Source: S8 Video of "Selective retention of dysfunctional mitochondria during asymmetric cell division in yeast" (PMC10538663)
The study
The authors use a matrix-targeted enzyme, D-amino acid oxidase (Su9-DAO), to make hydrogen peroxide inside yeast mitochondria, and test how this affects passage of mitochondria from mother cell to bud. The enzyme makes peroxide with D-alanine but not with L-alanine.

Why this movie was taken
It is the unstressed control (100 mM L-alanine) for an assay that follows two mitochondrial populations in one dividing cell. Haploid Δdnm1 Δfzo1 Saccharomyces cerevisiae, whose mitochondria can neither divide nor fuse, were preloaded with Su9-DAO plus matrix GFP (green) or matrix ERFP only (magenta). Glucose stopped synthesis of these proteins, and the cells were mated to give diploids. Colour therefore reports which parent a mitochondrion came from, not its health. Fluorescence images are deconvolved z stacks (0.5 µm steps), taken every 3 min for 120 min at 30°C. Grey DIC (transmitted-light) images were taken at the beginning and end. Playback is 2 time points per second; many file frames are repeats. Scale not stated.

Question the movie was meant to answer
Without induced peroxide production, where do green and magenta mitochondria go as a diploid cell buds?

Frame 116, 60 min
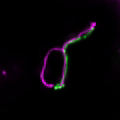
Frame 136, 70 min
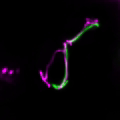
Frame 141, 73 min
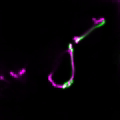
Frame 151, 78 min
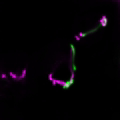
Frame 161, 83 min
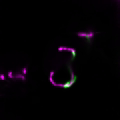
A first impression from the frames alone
Matrix label shifts along several tubules in both cells in the same interval as the neck breaks. Seen: at 66 min the mother's ERFP arm, her GFP (Su9-DAO) shaft and the labelled tubules in the daughter were all traceable. At 69 min both labels had a gap at the neck. In the same interval the ERFP arm almost vanished, the mother's GFP was left mainly at her two ends, and ERFP in the daughter gathered at the two ends of her bundle. The mother's main ERFP shaft stayed bright, so this was not a general loss of signal. Inference: severing without Dnm1 may release tension or briefly open tubules, so that matrix redistributes through the remaining network before or during resealing. The notes treat the break and the arm's disappearance separately; their coincidence in both cells may be the more informative feature. The arm had already been dimming since 57 min, so part of the change may be unrelated.

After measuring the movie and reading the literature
Mitochondria dim as field jumps during cell division
In one dividing yeast cell, stretches of several mitochondria dimmed in the same 3 minutes that the mitochondria separated at the bud neck, but the picture also jumped sideways then and only one of four dimming stretches clearly blurred, so neither a loss of focus nor a movement of contents is established.

What is untested comes first. The file holds projections, so a change in depth cannot be measured; there is no membrane or septum marker; and sampling is every 3 min. Neither cause below is proven.

As a yeast cell divides, the mitochondria running through its neck must end up as two sets. In this one cell, lacking Dnm1 and Fzo1, both colours lose continuity at the neck between 66 and 69 min: signal falls about five-fold and is nearly nil at 72 min. In that step the daughter's bundle and the mother's GFP shaft dim in the middle and brighten at ends, while her main ERFP shaft stays bright. The first reader suggested tension release or matrix flow.

The imaged field jumps in exactly this step: the target by 6 px, against 0 to 2 px otherwise, and an unconnected neighbour by about 9 px. The unequal shifts mean that a rigid stage move is not shown.

Width helps to separate the causes: an emptied tubule should stay narrow, one leaving focus should widen. Of four dimming measurements, one clearly widened (the arm, 3.6 to 7.1 px), one slightly (daughter ERFP, 2.8 to 3.5) and two did not (mother GFP and daughter GFP). One volume later both mother shafts are dim and wide, and GFP recovers. Focus thus fits the arm and the later volumes, but not everything at 69 min. Thresholded totals also fell only 5 to 20% in this step, with larger losses later, which redistribution could give too. Per-volume scaling is possible, since most volumes peak near 255.

Timing weakens the link with separation: the arm had lost most of its peak by 57 min and daughter ERFP was thinning before the gap.

None of three profiled divisions shows the multi-tubule pattern, but none matches in conditions: S9 and S7 had D-alanine, S6 and S7 are zygotes, and only ERFP was profiled in S9 and S7. They are not perfectly flat: in S6 one bud ERFP segment fell from 111 to 65 at separation while another rose from 83 to 112, and in S7 the bud's far tip fell from 117 to 46 in the next volume.

The paper's passages and Fig 9 neither report nor plot this. The nearest opened work concerns force-driven matrix-free tubules in mammalian cells. I judge sample movement with focus change the likeliest main cause (about 45%), scaling a further 15% and real thinning about 30%. Imaging artefact is favoured, not shown, and the proposed matrix flow remains untested.

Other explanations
A. Real thinning, or contents moving towards tubule ends, around separation (about 30%). For: constant width, brighter ends and nearly held totals in mother GFP and the daughter at 69 min. Against: daughter ERFP thinning began before the gap, the arm blurred, the ERFP shaft changed one volume later, and 0 of 3 other divisions show the pattern. Cause by severing is untested.
B. Per-volume display or deconvolution scaling as main cause (about 15%). For: most volumes peak near 255; Methods state brightness, contrast and background adjustment. It fits dimming without widening. Against: haze did not fall (2.36 to 2.93 mother, 2.24 to 2.85 daughter), though this is coarse; the ERFP shaft stayed bright; scaling cannot widen the arm.
C. Unrelated remodelling, bundling or movement between volumes (about 10%). For: the arm dimmed at 54 to 57 min. Against: several tubules changed in one step.
D. Bleaching: rejected. Signal recovers and changes are local.
E. Matrix leaking through severed ends: not supported. Ends next to the gap are bright at 69 min; no septum, membrane or leak marker.

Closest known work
Nearest opened: PMC10998583. Tensile force on mammalian mitochondria pulls out thin tubules, some without matrix (18.95% of tubulations), before DRP1/MFF-linked fission. Same: tension, matrix-poor segments, division. Different: mammalian cells, outer-membrane marker, Drp1-dependent, not cytokinesis. Left as new if real: simultaneous thinning of tubules in mother and bud as continuity is lost at the neck without Dnm1 or Fzo1; this movie does not establish it.
PMC13627768 (opened): review of mitochondrial pearling, reversible tension-related beading. Different: regular beads, not whole shafts dimming between bright ends; no yeast neck separation in the passages returned.
PMC5679753 (abstract only): mechanical force induces fission by recruiting the fission machinery.
PMC11423663 (abstract only): Atg44/mitofissin in Dnm1-mediated yeast fission.
PMC11433125, PMC4951512 (abstracts only): yeast cytokinesis; abstracts do not mention matrix movement.
No match found in title and abstract searches.

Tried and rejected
Whole-cell ridge width was 5 to 8 px even in quiet frames because parallel tubules merge; hand-placed cross-sections were used instead. It gave no sign of general ERFP blur at the break (median width 5.0 to 6.0 px; dim fraction 0.25 to 0.29), and the dim fraction rose one volume later (0.48). Neighbour sharpness was flat (0.21 to 0.20); its signal rose from 12941 to 16085, but entering the field could do that. Cytosolic haze rose slightly, against general dimming, but lies at 2 to 3 grey levels. My first claim that focus explains most of the step was narrowed after counting widths.

